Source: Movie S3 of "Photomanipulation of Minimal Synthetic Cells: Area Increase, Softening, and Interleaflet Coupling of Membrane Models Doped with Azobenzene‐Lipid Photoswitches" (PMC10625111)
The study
The authors make cell-sized giant unilamellar vesicles (GUVs) from the ordinary lipid POPC mixed with azo-PC, a lipid with an azobenzene group in one tail. Ultraviolet light (365 nm) switches azo-PC from its trans to its cis form; blue light reverses this. They study how switching affects the membrane. No living cells are involved.

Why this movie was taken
It is part of the basic description of how free vesicles respond to light. It shows two GUVs of 50 mol% azo-PC and 50 mol% POPC, with radii of about 10 and 12 µm, in a single phase contrast view. Phase contrast was used to observe vesicles without fluorescent dye, avoiding possible dye effects. The supplement describes no electric field for this movie. It is a real-time recording at 50 frames per second; the printed clock runs from 0.00 s to about 13 s. The label "UV illumination" marks when the UV is on. No scale bar is visible.

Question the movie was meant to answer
Does UV illumination affect the vesicles' appearance, and if so, how and how quickly?

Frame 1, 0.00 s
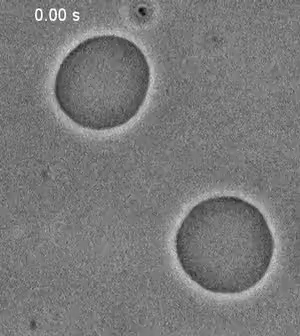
Each vesicle is a closed lipid bilayer, probably a single one, with no cytoskeleton or protein, so its shape depends on membrane area, enclosed volume, tension and bending stiffness. Half of its lipids are POPC and half azo-PC, whose azobenzene tail is fairly straight in the trans form and packs closely with its neighbours. From other work, 365 nm light kinks the tail into the cis form, which takes up more area and generally makes the bilayer thinner and softer. Water crosses the membrane slowly and trapped sugars hardly at all, so volume should stay nearly fixed over seconds. Any added area would then become excess membrane, free to undulate or deform. The experiment asks whether this molecular switch visibly reshapes a whole vesicle, and how fast.

For now the UV is off and azo-PC is presumably mostly trans. Both vesicles are intact and nearly spherical, with smooth, closed contours and no buds or tubes, so they have little visible spare area. The upper one is slightly out of round, which hints at a small reserve of area and low tension, though one frame cannot show fluctuations. Their dark interiors and bright halos indicate that they retain a solution of different refractive index from the medium, probably sucrose inside and glucose outside.

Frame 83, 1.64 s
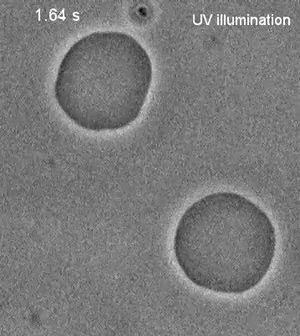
Both vesicles already fluctuate before the UV comes on. Their outlines shift between round, slightly oval and bluntly cornered within a few tenths of a second, as thermal energy bends a fluid bilayer under low tension. So both, not only the upper one, hold some spare area, and undulation alone cannot be credited to the light.

UV starts between 1.52 and 1.56 s, and both vesicles begin to widen almost with it. By 1.64 s each cross-section covers 7-8% more area (about 4% in width), far beyond the roughly 0.4% scatter before UV, and both contours are gently faceted, most clearly in the upper vesicle. That fits azo-PC beginning to switch to cis, with the kinked tails pushing lipids apart and giving the bilayer more area. With volume nearly fixed, the vesicles cannot inflate in a tenth of a second, so they probably flatten along the unseen vertical axis or bulge sideways. Sagging under a denser filling is probably too slow to do this alone; compression of the growing membrane may push it outward. The size and match of the change in both vesicles favour a light response, though the frames do not report isomerization itself.

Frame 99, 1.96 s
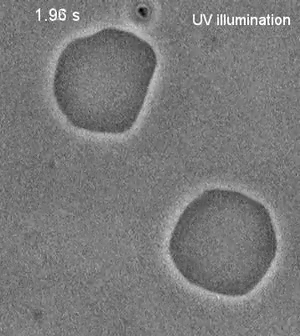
Both vesicles keep gaining slack membrane, and it now deforms them far more than thermal bending did before the UV. The upper vesicle's flank facing its neighbour flattens, then bows slightly inward between two sharpening corners, and a shallow dent forms along its opposite upper edge. The lower vesicle turns from nearly round to a blunt polygon. A taut sphere cannot hold inward-curved stretches, so tension must be very low, probably because more azo-PC has reached the bulky cis form. Added area, a softer bilayer and thermal bending could all contribute to these dents, and the outline cannot separate them.

Both outlines also span about 6-7% more in each direction than at 1.64 s. Volume can hardly rise that fast, so the vesicles probably flatten along the unseen vertical axis, with protruding corners adding some of the span. The deformation builds over about 0.3 s in both vesicles rather than flickering back, which strengthens the case for a light response. Both remain closed and keep their dark rims and halos, so there is no sign of rupture or major leakage.

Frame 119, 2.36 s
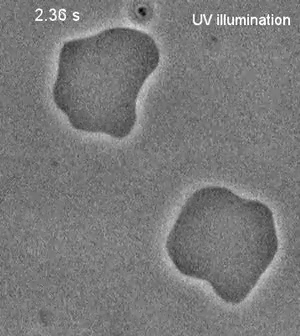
Both vesicles now hold far more membrane than their volume needs, and the bilayer folds into lobes separated by dents. In the upper vesicle, the slightly hollow flank facing its neighbour deepens steadily into a broad inward bay, while smaller dents appear along its lower edges. In the lower vesicle, a dent starts on the lower-left side near 2.1 s and deepens, another follows on the upper right, and the outline becomes roughly five-lobed.

These dents mostly grow in place over 0.2-0.4 s: trans-to-cis switching probably adds area faster than the membrane can smooth itself out against the surrounding water, so it buckles, with thermal fluctuations perhaps seeding the dents. Softening by cis azo-PC could contribute, but shape alone cannot separate it from added area. The lobes still push outward, lengthening each vesicle's longest span by 7-8%, but the flanks sink in. The contour therefore lengthens by about 5% while the enclosed cross-section grows only 1-2%, so new area now goes mainly into folding rather than general widening. Both vesicles still retain their contrast, arguing against major leakage.

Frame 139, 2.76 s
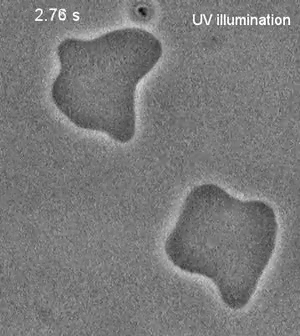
Both vesicles now gather their excess membrane into fewer, deeper folds. In the lower vesicle, the dents at the upper right and lower left deepen while the right-hand corner between them rounds off, taking it from about five lobes to four, and its bottom lobe narrows and lengthens. In the upper vesicle, the bay facing its neighbour tightens into a notch, the upper-left dent deepens, and a new dent opens on the left from about 2.4 s. Meanwhile, the small dent on the lower left smooths out.

This probably reflects bending energy: short ripples are costly and relax within tenths of a second in water, whereas broad folds relax more slowly and can absorb the added area. The contour lengthens by another 5%, and the lower vesicle's bottom lobe pushes out by about 6% of the original diameter, yet each cross-section shrinks by about 1%. The flanks therefore sink in about as fast as the lobes extend, and some of the trapped volume probably shifts above or below the focal plane. The lengthening contour suggests that trans-to-cis switching is still adding area, although area already gained could still be rearranging. Neither vesicle shows pinching off or loss of contrast.

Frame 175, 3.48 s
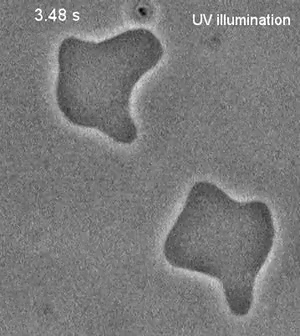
Both vesicles keep deepening their main folds while losing the small ones. In the upper vesicle, the shallow left dent fades over about 0.6 s, while the bay facing its neighbour widens from a notch into a smooth curve and sinks further, the upper-left dent deepens and the bottom lobe narrows. This supports the idea that short ripples relax first and leave their area to longer folds.

In the lower vesicle, the straight right flank turns hollow from about 2.9 s, opposite the lower-left dent, which grows more than half as deep again. Together they pinch the bottom lobe into a blunt finger about a quarter of the body's width, and its tip moves out far enough to help lengthen the whole vesicle by 7-8%. The finger stays openly joined to the body, so it is not budding off; in one focal plane it could also be a section through a flattened ridge.

The two vesicles now differ. The upper one's contour stops lengthening by about 3.3 s, and its cross-section shrinks by about 4% as the flanks sink in; the lower one's contour grows by about 5% more and levels off near the end. Area gain is therefore probably slowing as azo-PC nears its UV steady state, though growth out of focus would be missed.

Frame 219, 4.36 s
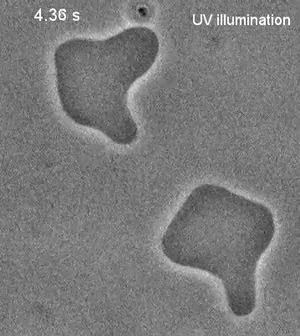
The vesicles go on trading several folds for a few, without visibly gaining more span. In the lower vesicle, the upper-right dent shallows steadily and is nearly flat by 4.36 s, so the body becomes a blunt diamond. Meanwhile the hollow on the right flank deepens, and the bottom finger becomes more nearly parallel-sided with a rounder tip. The tip barely advances and the junction stays wide open, so the finger is being reshaped rather than extruded or pinched off. Concentrating curvature there probably lets the rest of the membrane relax. A preference for outward bending could help stabilise the finger, but this view cannot test that.

In the upper vesicle, the upper-left dent also shallows and the left flank smooths, while the bay facing its neighbour deepens and tightens again and the bottom lobe rounds. Its earlier widening was therefore not a one-way relaxation. Steady spans fit azo-PC being near its UV steady state, with slow bending relaxation and thermal motion now setting the shapes.

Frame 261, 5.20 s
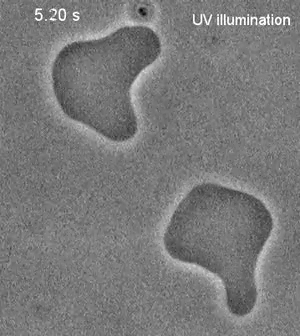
The vesicles now seem to have little left to do but relax: broad folds persist while short-wavelength bends come and go. In the lower vesicle, the nearly flat upper-right flank dents again at about 4.5-4.6 s, then smooths until it bows slightly outward by 5.20 s. Its flattening at 4.36 s was therefore not final, and thermal bending probably still ripples this slack membrane.

The finger, by contrast, keeps its length and open junction, while its end becomes rounder and slightly fuller. That could be an early move toward a bulb on a neck, but the change is small and the neck is not closing. Its persistence suggests a locally favourable or very slowly relaxing shape.

The upper vesicle loses its corners: the left flank rounds, the lower-left edge nearly straightens, and the bay facing its neighbour tightens until about 4.8 s, then opens, leaving a smoother kidney-like outline. Spans change only by a few percent, so there is still no sign of substantial further area gain from azo-PC.

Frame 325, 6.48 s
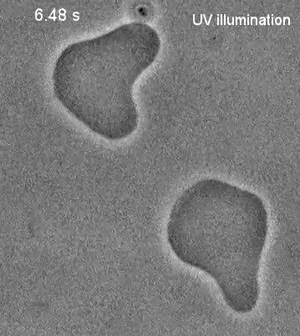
The vesicles are losing their remaining corners and settling into simpler, low-curvature outlines, as expected when slack membrane lowers its bending energy after most area gain is over. In the lower vesicle, the deep lower-left dent loses about half its depth, the right flank straightens, mainly after about 6.0 s, and the finger's base widens until it tapers smoothly from the body, giving a lopsided pear. The vesicle's length hardly changes, so the finger is being filled in from its base rather than pulled back. This weakens my suggestion of an early bulb on a neck: the finger was more likely a slowly relaxing fold than a stable protrusion.

The upper vesicle smooths its lower-left edge from slightly hollow to gently bowed, and its bottom lobe, briefly pointed, becomes blunt. Only the bay facing its neighbour remains deep, leaving a bean shape.

The lower body narrows by nearly a tenth, but the filling dents more than make up for it: its whole cross-section grows by about 4%, so this is no sign of membrane or volume loss. Both vesicles stay closed and keep their contrast, so their contents still appear retained.

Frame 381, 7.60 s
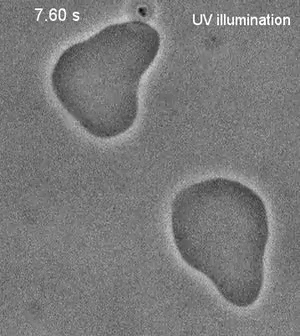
The vesicles now relax even their deepest folds, so the long-lived features also look like slow transients rather than stable shapes. In the lower vesicle, the lower-left dent shallows mainly between about 6.6 and 7.0 s. The finger broadens and its tip draws back by a few percent of the vesicle's length, while the upper-right shoulder rounds, turning the lopsided pear into a blunt teardrop. This supports reading the finger as a slowly relaxing fold.

The upper vesicle's bay facing its neighbour, the deepest fold left at 6.48 s, opens more gradually: it loses about a third of its depth by 7.0 s and nearly half by 7.60 s, but remains a clear hollow. The bottom lobe becomes broader and rounder. A shallow dent persists along the upper-left edge, so the membrane is still slack.

With UV still on, azo-PC should remain largely cis, so smoother outlines need not mean lost area. As the dents fill, the cross-sections grow by about 2-4%. With volume nearly fixed, that suggests the vesicles are again becoming flatter vertically, with excess area shifting into broad curvature out of focus. Neither vesicle visibly buds or loses its contents.

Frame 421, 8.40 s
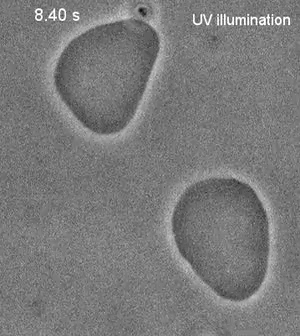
Both vesicles now iron out their last inward folds and become almost fully convex, as expected when slack membrane relaxes its bending energy after area gain has slowed. The upper vesicle loses its upper-left dent by about 8.0 s, and its bay facing the neighbour becomes nearly straight by 8.16 s. That flank hollows slightly again, then straightens by 8.40 s, so small bends still come and go. In the lower vesicle, the right flank bows outward and the lower-left dent is almost flat. The finger merges into a broad rounded end whose tip draws back by about 4% of the vesicle's length, further evidence of a slow fold.

Neither vesicle returns to its near-round outline from before UV: both are blunt egg shapes about a third longer than wide, so spare area remains. Such a modest elongation can hold only a little of it. With azo-PC presumably still largely cis, the rest probably lies in vertical flattening or curvature out of focus. Storage in tubes or buds too small to see cannot be excluded. The dark rims and bright halos persist, again arguing against major leakage.

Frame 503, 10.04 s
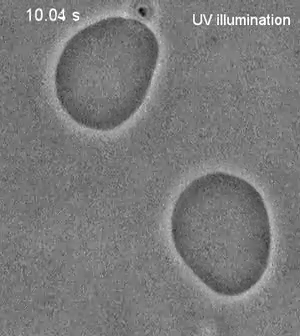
Both vesicles have lost their folds but stay elongated, about 1.3 times as long as wide, and thermal bending now plays over smooth, broad shapes. The lower vesicle's lower-left dent disappears by about 8.7 s, and the former finger, still pointed then, broadens into a rounded end. Its length stays nearly constant while the tapered end fills out, so membrane and enclosed volume are probably being redistributed. The upper vesicle's flank facing its neighbour hollows again near 8.96 s, then fills into a nearly smooth oval. Corners and shallow dents come and go within about 0.3 s in both, so the membranes remain slack.

An elongated body of this modest aspect ratio would need only about 1% more area than a sphere. In another movie of this study, a vesicle of the same composition stretched by an electric field gains roughly 15% in area under UV. Assuming azo-PC stays largely cis here too, most of the excess probably lies in vertical flattening, folds out of focus, or unresolved tubes or buds. Their retained phase contrast still argues against major leakage.

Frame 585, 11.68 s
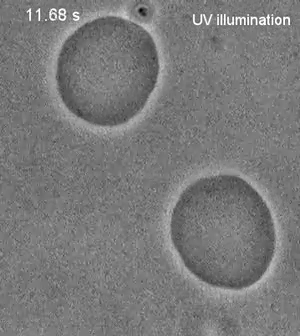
Both vesicles now lose much of their remaining elongation, the slowest deformation left, so even this stretched form looks like part of the slow relaxation. The upper vesicle rounds more completely: its tilted oval goes from about 1.26 to 1.10 times as long as wide, with most of the change after about 10.8 s. The lower vesicle goes only from about 1.3 to 1.2. It shortens by about 7%, partly before 10.8 s and partly after 11.2 s, and widens by about 5%, mostly after 10.8 s, as its tapered end merges into a blunt body.

Each vesicle's cross-section keeps nearly the same area, so enclosed solution and membrane are probably redistributed sideways rather than lost. A rounder outline holds even less excess membrane in this plane. If azo-PC stays cis, that would fit a pancake-like flattening, round from above, but an inward dimple on the top or bottom face, or hidden tubes or buds, would fit too.

Faint corners and flat stretches still come and go, notably on the lower vesicle's lower-left flank, so tension remains low. Both outlines keep their dark rims and halos, again without sign of major leakage.

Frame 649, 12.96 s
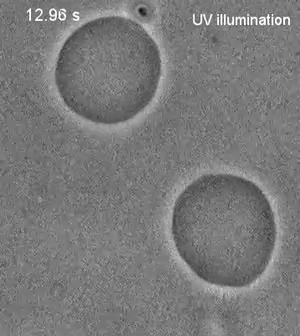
Both vesicles have reached a slack, gently fluctuating state, and no new folds develop although the UV stays on. The upper vesicle is nearly circular by about 12.3 s, lengthens slightly near 12.7 s and is round again at the end, with almost unchanged cross-sectional area, so this is mostly thermal shape change rather than further relaxation. The lower vesicle stays a blunt oval, its lower-left flank rounding and flattening by turns, and its sideways redistribution continues only slowly.

Over the movie, both membranes respond within a tenth of a second of UV onset, fold most deeply about two seconds later, lose their dents by about 8.4 s, and round up over the next four seconds. Because smoothing happens under continued UV, it probably reflects mechanical relaxation of membrane enlarged by cis azo-PC, not return to trans. Both cross-sections end 25-28% larger in area than before UV, which at fixed volume fits vertical flattening. Whether a dimple, tubes or buds hold further area remains unresolved; in another movie of this study, buds on a vesicle of the same composition are drawn back in under continued UV, which makes lasting buds less likely. Halo and rim contrast persist, somewhat weaker, so there is no visible rupture or sign of major leakage.

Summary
A giant vesicle is a fluid bilayer around a nearly fixed volume, so added membrane area becomes slack that can bend. From other work, UV kinks azo-PC's tail from trans to cis, thinning the bilayer (PMC11636378) and generally enlarging and softening it. Before UV, both vesicles are nearly round and fluctuate gently. UV begins between 1.52 and 1.56 s; within 0.1 s both cross-sections are 7-8% larger and their contours faceted. By 2.36 s they are lobed and dented, probably because area is added faster than the membrane can smooth itself against the surrounding water. Short bends then give way to fewer, deeper folds: a bay in the upper vesicle and an open-necked finger in the lower, with contours longest at about 3.3-3.6 s. These folds fade mainly after 5 s, leaving egg shapes at 8.40 s and a near-circle and a blunt oval by 12.96 s, both wider than at the start. Since UV stays on, this is probably mechanical relaxation, not return to trans. Rims and halos persist, arguing against major leakage.

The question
Yes, UV visibly changes both vesicles. The movie answers clearly for appearance and visible timing, and partly for cause. Compared with 0.00 s, the membranes are faceted by 1.64 s, strongly lobed at 2.36 s and deeply folded from about 3.5 to 5.2 s. They are mostly convex at 8.40 s and nearly smooth but enlarged in cross-section at 12.96 s. So the response starts within a tenth of a second, folding is deepest about two seconds after UV onset, dents are gone after about seven, and rounding takes about four more. This movie has no azo-free control and no blue-light reversal. In another movie of the study, a pure POPC vesicle in an electric field barely changes under UV, so UV alone is unlikely to be the cause. This movie cannot measure total area, bending stiffness or the isomerization rate, so attributing the change to cis azo-PC rests on other work.

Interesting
1. Both vesicles end about 12-13% wider on average than before UV. Sphere-like swelling would need roughly 40% more volume, so flattening is more likely. Halo and rim contrast fall by roughly a fifth or less, which would fit a thinner vesicle, but small focus changes or a modest leak could do the same. I am confident of the widening, moderately of the flattening. Confocal z-stacks or side views, with density-matched solutions, would test it.

2. Smoothing under continued UV leaves the excess area unaccounted for. Flattening a sphere into a simple ellipsoid of this width at constant volume needs only about 2% extra area, whereas a field-stretched vesicle of the same composition in another movie gains roughly 15%. An inward dimple, or tubes or buds too small to see, could hold the rest; none is resolved here, so this is a guess. Visible buds on 50 mol% azo-PC vesicles in two other movies are largely drawn back in under continued UV, which weakens the bud idea. Confocal stacks with a trace membrane dye, plus area measurement by micropipette, would test it.

3. Folds coarsen on a similar timetable in both vesicles despite different shapes. Water viscosity and bending stiffness may set the pace. I am fairly sure of the coarsening, less of its cause. Contour-mode analysis while varying viscosity and UV intensity could separate slow relaxation from slow switching.

